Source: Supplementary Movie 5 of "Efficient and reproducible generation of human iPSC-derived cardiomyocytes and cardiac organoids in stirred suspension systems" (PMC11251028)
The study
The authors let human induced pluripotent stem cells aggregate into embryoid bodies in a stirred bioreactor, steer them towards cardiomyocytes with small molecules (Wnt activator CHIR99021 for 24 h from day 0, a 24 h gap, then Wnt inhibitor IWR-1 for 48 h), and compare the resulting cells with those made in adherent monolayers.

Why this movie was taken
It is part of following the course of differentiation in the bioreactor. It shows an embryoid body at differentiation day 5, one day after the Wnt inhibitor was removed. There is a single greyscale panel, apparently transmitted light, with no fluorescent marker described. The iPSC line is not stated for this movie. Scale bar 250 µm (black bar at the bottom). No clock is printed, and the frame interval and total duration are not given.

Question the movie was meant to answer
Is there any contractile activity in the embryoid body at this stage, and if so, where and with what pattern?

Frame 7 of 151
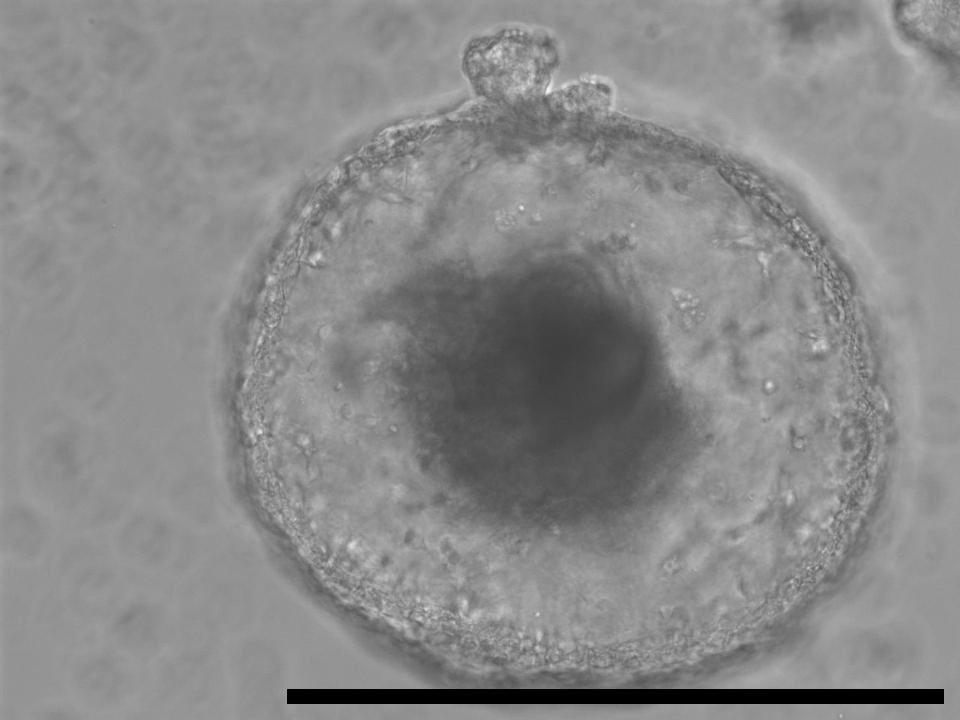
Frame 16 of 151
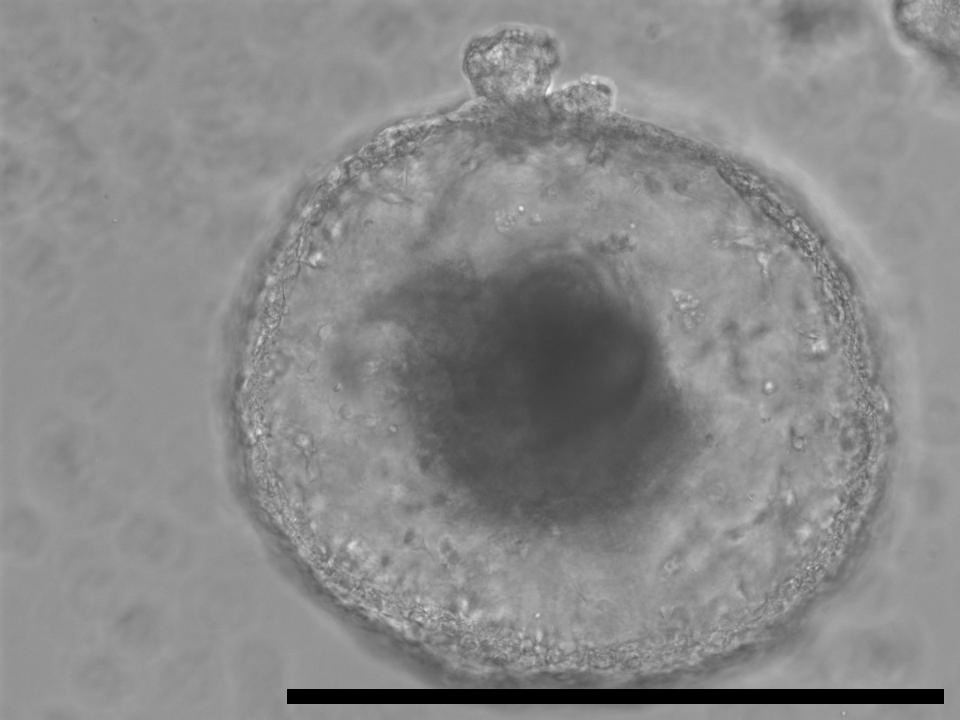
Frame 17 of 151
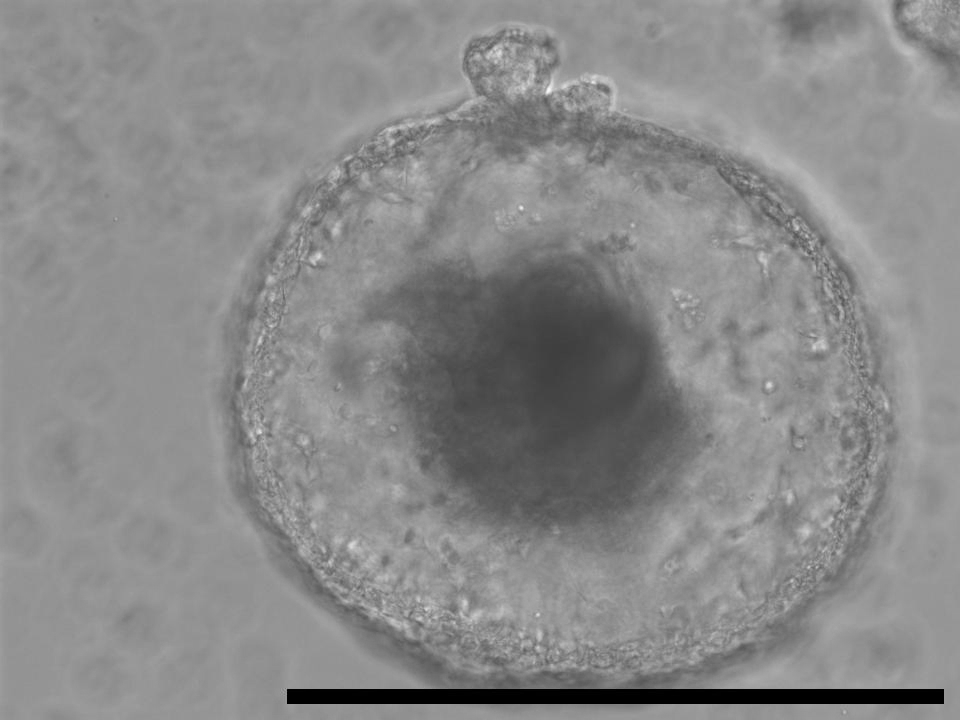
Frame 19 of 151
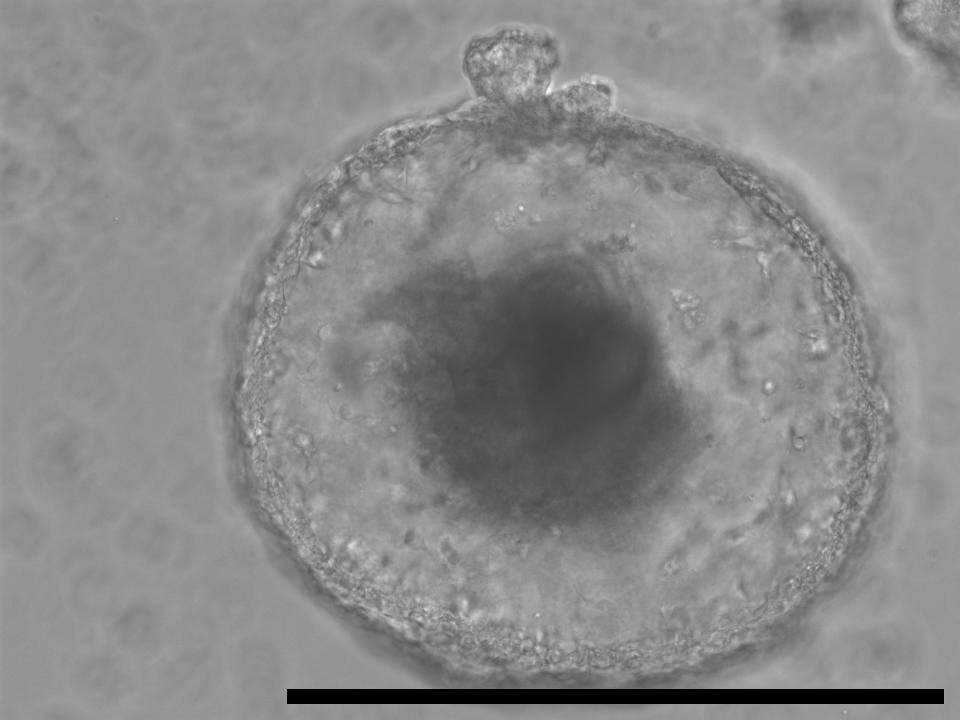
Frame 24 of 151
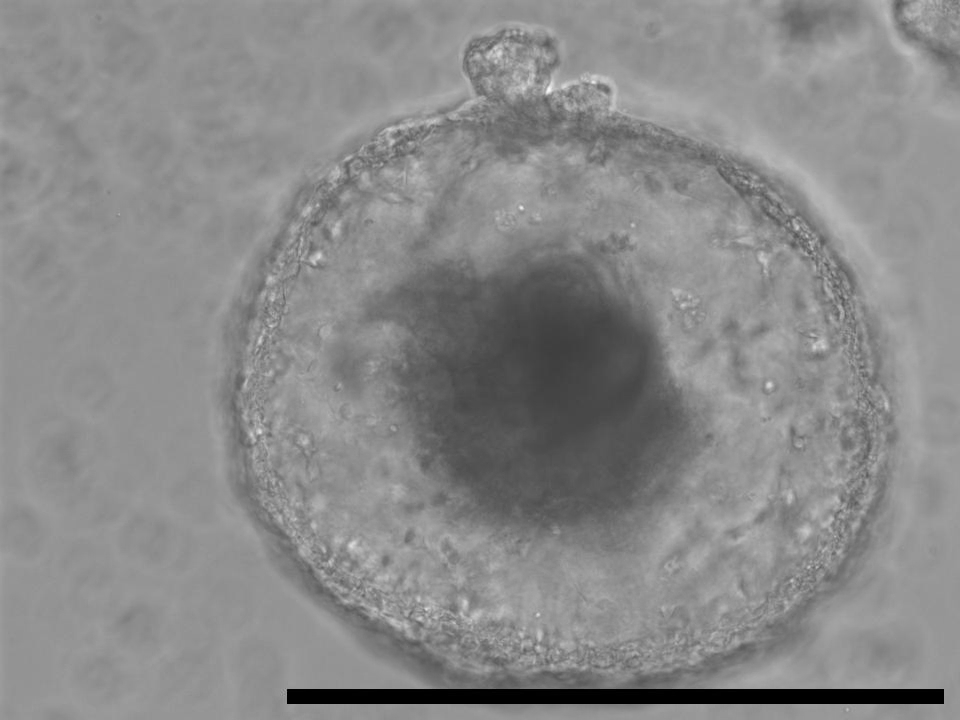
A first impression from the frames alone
Regular body-wide beat one day after Wnt inhibitor removal. Seen (from the notes' frame-by-frame tracking): six reversible deformations peak near frames 7, 34, 61, 89, 116 and 144. Intervals are 27, 27, 28, 27 and 28 frames, the spatial pattern is the same each time and the amplitude is nearly constant. Established: in a similar stirred culture, contraction was reported from days 6-7, and in mouse embryos asynchronous single-cell calcium oscillations precede coordinated beating. Inference: at day 5 this tissue already has one dominant pacemaker and reproducible recruitment, not scattered twitching cells. The spread of intervals is no larger than one frame, so the true jitter may be smaller than the sampling can show.

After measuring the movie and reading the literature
Day-5 heart-cell sphere beats regularly and faintly
One ball of differentiating human heart cells makes six faint, near-evenly spaced twitches of about 0.1-0.2 micrometres on day 5; parts of its left rim shrink in each while the inside stretches, and the source paper already presents this movie as beating.

Untested first: this is one embryoid body, with no second day-5 movie, no calcium or troponin signal, no blocker and no clock. What starts the beat cannot be settled here.

What is seen is clear. Six of six listed deformations are real, peaking near frames 8, 34, 62, 90, 117 and 144. Using a pattern learned from the other beats, four of four later beats reach 0.86-1.18 against resting noise near 0.1. The pooled background drifts slowly without beating.

The rhythm is regular, but only to the limit of the recording. Five intervals average 27.5 frames, SD 0.5. Thirteen frames repeat the frame before, and the second beat is a single image shown twice, so true jitter is unknown. Amplitude varies more than first reported: beats 1-2 are about 0.83 of the mean, and cross-validated peaks climb from 0.86 to 1.18. Motion is tiny, median 0.26 and at most 0.53 px, or 0.1-0.2 um.

All textured regions move, including the dense mass, but moving is not contracting. About half the displacement variance is rigid. Local strain shows two left rim regions shrinking in six of six beats while the interior and inner right side expand. A lower-right patch was inconsistent and is not counted. A second registration method reproduced the map (r = 0.98), while synthetic shift, rotation, blur and brightness changes gave at most 0.010% false strain against 0.108%. Out-of-plane tilt was not simulated. Null maps also correlated weakly (0.10-0.41) with the beat map, and the whole-body affine fit gave no consistent net shrinkage.

I infer that part of the rim is active muscle and the interior is stretched. This fits the authors' report of troponin-I-GFP at day 5 in contracting areas at the edges and the patchy signal in Fig. 1g. One dominant pacemaker and reproducible recruitment are not shown: sector lags were small and inconsistent, and passive coupling would give an equally repeatable pattern.

The source paper already reports the beat: the movie is captioned as beating at dd5 and contrasted with dd7; Fig. 5 adds only dd5 ACTN2 and dd15 rates. An orderly first beat is not surprising: in mouse, first foci generally share one rate, and asynchronous calcium activity comes earlier. Clusters including human cells share an interval. Another stirred culture contracted from days 6-7.

Verdict: real and already in the paper. Only this body's interval figures and strain map are additional. Calcium imaging of many day-5 bodies at a known frame rate would decide the rest.

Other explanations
1. Whole body actively recruited in each beat (first reader): about 25%. For: every textured region, and the dense mass, moves. Against: fixed zones of shrinkage and stretch in 6 of 6 beats, and half the motion is rigid.
2. Rolling or tilting of the body pulled by a small contractile patch, seen as apparent strain: about 10%. In-plane shift and rotation are excluded as a source; out-of-plane tilt is not.
3. Stage shift or vibration: under 2%. Background drift has no beats and synthetic shift gives no strain. Vibration may explain the wobble in frames 1-30.
4. Periodic encoding artefact: under 1%. Repeats cluster at 33-48 and beats persist in later frames with few repeats.
5. Pulled by a beating neighbour out of view: about 2%. The corner object moved 0.03-0.04 px; tissue outside the frame is untested.
6. Locked local oscillators instead of one pacemaker: open. Sector lags are under about 0.7 frame on average and change sign between beats in several sectors, so no origin can be read.

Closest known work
Nearest: PMC11251028 (source, opened): same movie, same beating claim, edge location stated. Left as new: only the interval measurement and strain map of this one body.
PMC5059139 (opened): mouse crescent; first beating in discrete foci that generally share one rate, about 30 bpm; asynchronous calcium oscillations come before beating. Same: earliest contractions already rhythmic. Differs: mouse embryo, calcium imaged.
PMC4264033 (opened): stirred human EBs contracting from days 6-7; later onset.
PMC8178324 (opened): clusters including hES-derived cells adopt a synchronised interval; re-clustered, already differentiated cells.
PMC8192303 (opened): heart-forming organoids, contraction from d7-d10, circular or point-initiated calcium patterns.
PMC5684290 (abstract only): the steadier cell sets the rhythm; fluctuation falls with cell number.

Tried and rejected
Frame deviation from the median: false extra peaks at about frames 16-31, removed by pattern projection.
Whole-body affine strain: sign differed between beats (+0.026 to -0.020); replaced by local maps, so no claim of net shrinkage of the body.
Wave or origin mapping by sector: lags inconsistent.
Stalled registration fits returning exact 0.00: discarded and redone.
Phase correlation: software error.
Beats per minute: no frame rate given.
Single 'dominant pacemaker' and 'reproducible recruitment': not claimed.

